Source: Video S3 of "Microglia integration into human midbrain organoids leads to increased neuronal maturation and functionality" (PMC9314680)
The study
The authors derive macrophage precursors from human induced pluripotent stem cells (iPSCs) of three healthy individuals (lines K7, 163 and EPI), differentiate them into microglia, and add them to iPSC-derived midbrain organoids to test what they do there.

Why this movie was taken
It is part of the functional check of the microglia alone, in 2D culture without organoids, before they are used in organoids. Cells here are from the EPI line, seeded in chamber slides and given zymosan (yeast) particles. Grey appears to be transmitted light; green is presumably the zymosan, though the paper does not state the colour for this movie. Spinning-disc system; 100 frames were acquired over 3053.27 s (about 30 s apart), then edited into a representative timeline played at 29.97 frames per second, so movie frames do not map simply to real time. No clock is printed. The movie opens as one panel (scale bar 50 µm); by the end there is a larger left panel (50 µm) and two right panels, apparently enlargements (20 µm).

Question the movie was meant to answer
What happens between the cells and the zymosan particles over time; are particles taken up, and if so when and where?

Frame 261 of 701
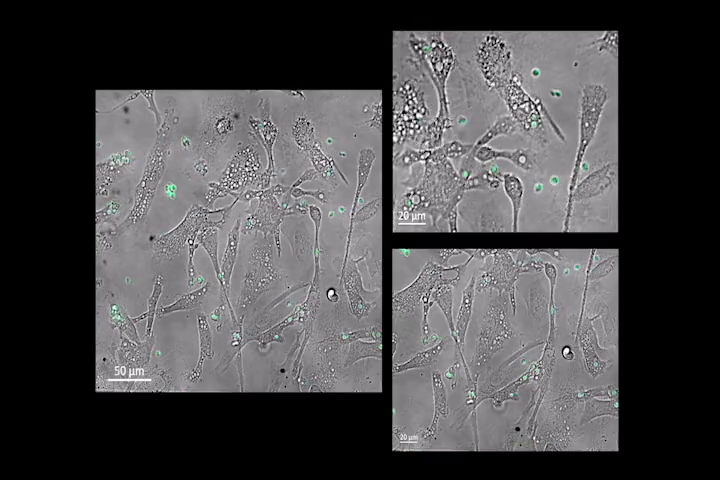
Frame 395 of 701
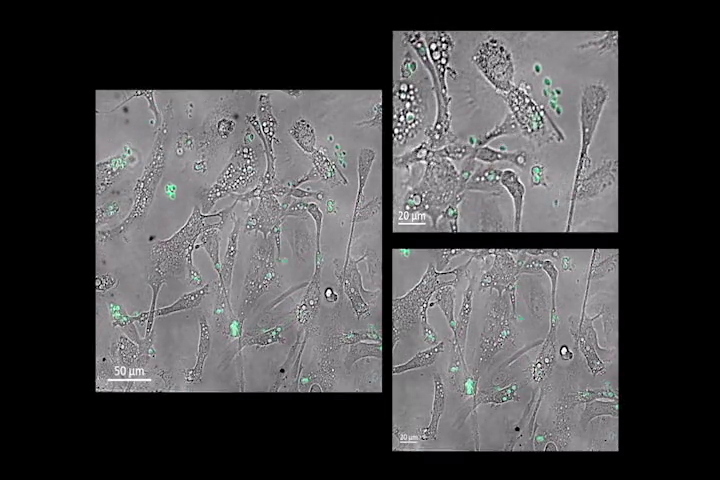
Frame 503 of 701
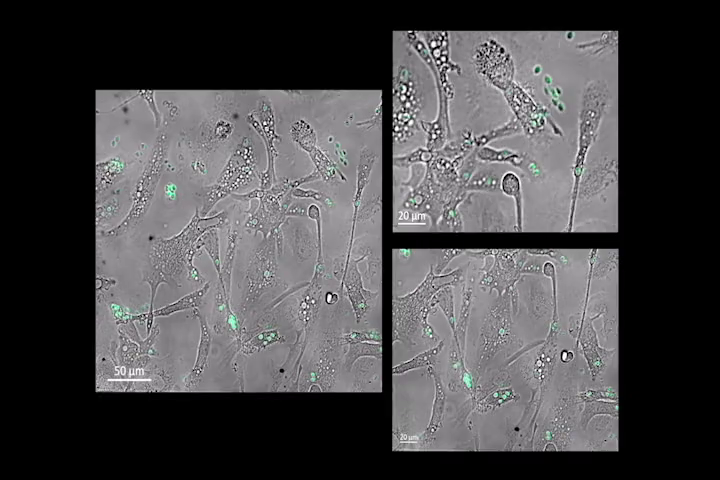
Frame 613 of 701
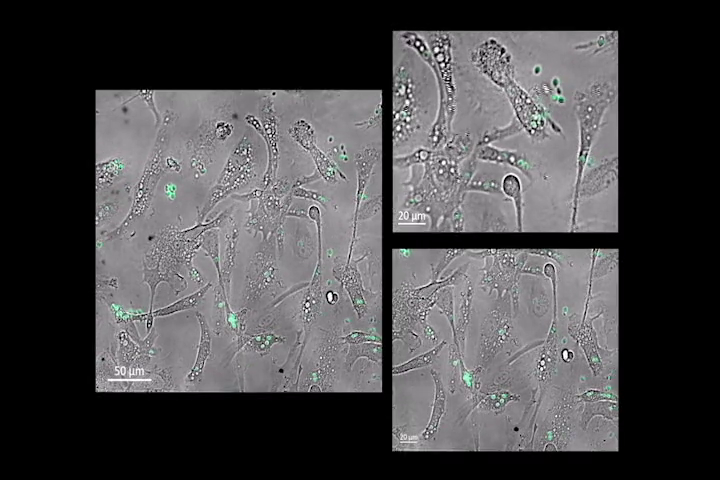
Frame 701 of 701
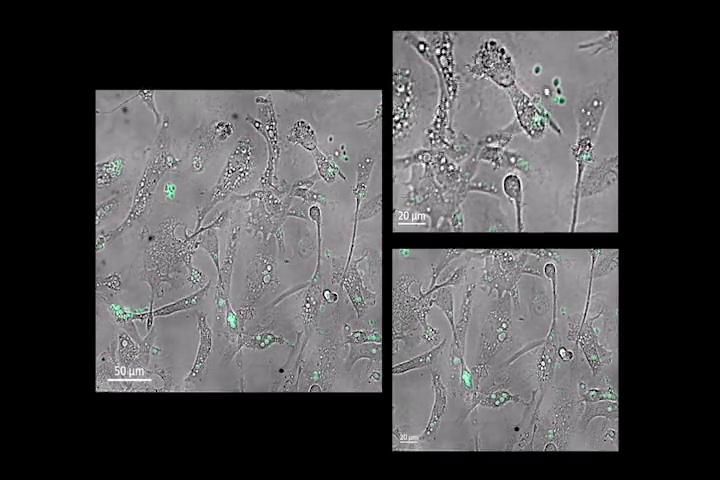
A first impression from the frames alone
A thin process captures a particle and carries it toward the cell body, at a slow net speed. Free particles slid past this process earlier. After local ruffling, one particle appears on it, the outline bulges around it, and bulge and particle move together about 20 µm toward the cell body, against the drift. If the playback pace is about 4 s per movie frame (inferred, no clock), the net speed is only about 1–2 µm per minute. Phagosomes pulled by microtubule motors can move much faster in runs, so slow actin flow, contraction or shortening of the cell is worth considering. A process able to capture and send cargo inward would extend the cell's feeding range.

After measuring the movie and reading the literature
Thin cell arm catches yeast, pulls it inward
In one human stem-cell-derived microglial cell, a yeast particle caught on a thin arm moves about 20 µm toward the cell's broad end in roughly 13 minutes, a speed normal for swallowed particles, so the apparent slowness needs no special explanation.

Microglia search with thin arms, and a particle caught far out must somehow reach the rest of the cell. The first reader saw this at the right edge of Video S3 and thought the journey suspiciously slow.

First, what could not be tested. Without z-stacks, a membrane label, cytoskeletal reporters, a nuclear stain or a clock, it is not shown that the particle is inside the cell, what moves it, or that the broad end is the cell body.

What is seen is real, in one cell. The particle climbs about 22 µm by about frame 613. Panel drift is at most one pixel, but the neighbouring cell shifts about 3.5 px the same way, leaving about 19 µm relative to it. The outline bulges around the particle from about 437, and it stays where the thick part of the process meets a thin strand. Of three contacts on this process, one was carried, one pair was held from about 595 and one was lost.

Capture probably starts earlier than reported: a bright, non-green object sits at the site from frame 317 and is wrapped in a ruffle before green appears at 415. That these are one particle is inferred.

The reader's refutation test gives a mixed answer. The particle closes on 3 of 3 granules by roughly 10–15 µm, so the cell is not simply moving as a block; from 541 to 571 particle and cytoplasm move together. Shortening of the thick segment may contribute, but granule V1 is nearly still while the particle advances in 437–485, so it is not the whole account. Correlation along the shaft was too noisy to use.

The speed argument fails. On the inferred clock the net speed is 1.5–1.7 µm/min. Published effective phagosome speeds in macrophages are 1.2 µm/min for 2 µm particles and 2.3 for 3 µm ones, a range that also matches actin flow. It is ordinary and selects no mechanism.

One of two other live movies has a similar case: a K7 process tip grips a particle at about frame 336–346 and it moves 14.6 px inward, about 10 µm at roughly 1.2 µm/min, with the scale bar read by eye. I saw none in the 163 movie, by eye only.

The source paper reports uptake in general, not this event, in the text, Figure 1 and legends examined. Zebrafish microglia are already known to form phagosomes on branches about 20 µm long and transport them to the cell body. A sound observation of known behaviour, driver undecided.

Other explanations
1) Shortening of the thick segment carries the particle, without motor transport through the cytoplasm (a driver within the best explanation). FOR: the particle stays at the thick-to-thin junction; V1 and V3 move toward it during 485–527 and V3 then moves with it. AGAINST: V1 is almost still (131 to 133 px) while the particle advances in 437–485. Shaft texture below the particle also seemed to move upward, but with weak correlations and ±4 px limit hits, so it decides nothing. About 0.4 as main driver; motor transport 0.35; surface or actin flow 0.25. Untested.
2) Whole-cell movement or drift only. FOR: shared movement in 541–571; a neighbouring patch moved about 3.5 px the same way. AGAINST: panel drift at most 1 px, changing gaps to 3 of 3 granules. About 0.05.
3) Particle outside the membrane, carried along the surface. FOR: no z data; it lies beside the shaft at 415–431. AGAINST: bulging outline on both sides from about 437. About 0.15.
4) Particle belongs to the flat neighbouring cell. FOR: the bright object at 317 overlies it. AGAINST: the particle leaves that cell along the shaft. About 0.05.

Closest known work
NEAREST: PMC9674339 (opened): zebrafish microglia form phagosomes at the tip of extensions about 20 µm long, 'subsequently transported towards the microglial cell body'; thick extensions retract at 3.6 µm/min. Same: capture on a process, then inward transport over a similar distance. Differs: in vivo, dying neurons, branch tip. Left as new: only the setting (human iPSC microglia, zymosan, 2D) and capture beside a shaft, each from 1 EPI cell.
PMC5719076 (opened): macrophage phagosome effective speed 2.3 µm/min (3 µm) and 1.2 (2 µm); instantaneous 1.9–2.5, comparable to actin flow. Same: speed range. Differs: IgG-coated beads in macrophages.
PMC6427835 (opened): microglial filopodia and lamellipodia engulf and then retract by actin/myosin contraction. Same: contraction as a driver. Differs: myelin debris, mechanism cited from earlier work.
PMC4553390 (opened): zebrafish microglia extend bulbous protrusions with phagocytic cups. Differs: in vivo; no speed for cargo on a process in the passages read.
PMC4752818 (listing only, not opened): dynein clusters drive rapid phagosome transport.

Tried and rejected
Stage drift (panel at most 1 px). Whole-cell translation as the full account of 437–541 (3 of 3 granule gaps change). Shaft sliding by axial correlation: summed to 23 px upward but with weak correlations and ±4 px limit hits; the lamella control was also noisy (0.28–0.96), so neither is used. Automatic width failed at several points. The granule list after frame 595 was cut off, so late gaps were not computed. Frames 423 and 453 show dissolve or interlace mixing and were not used as single time points. Searches for the filopodial-tentacle paper found nothing relevant. Particles in the lower-left EPI cells were viewed, not tracked.

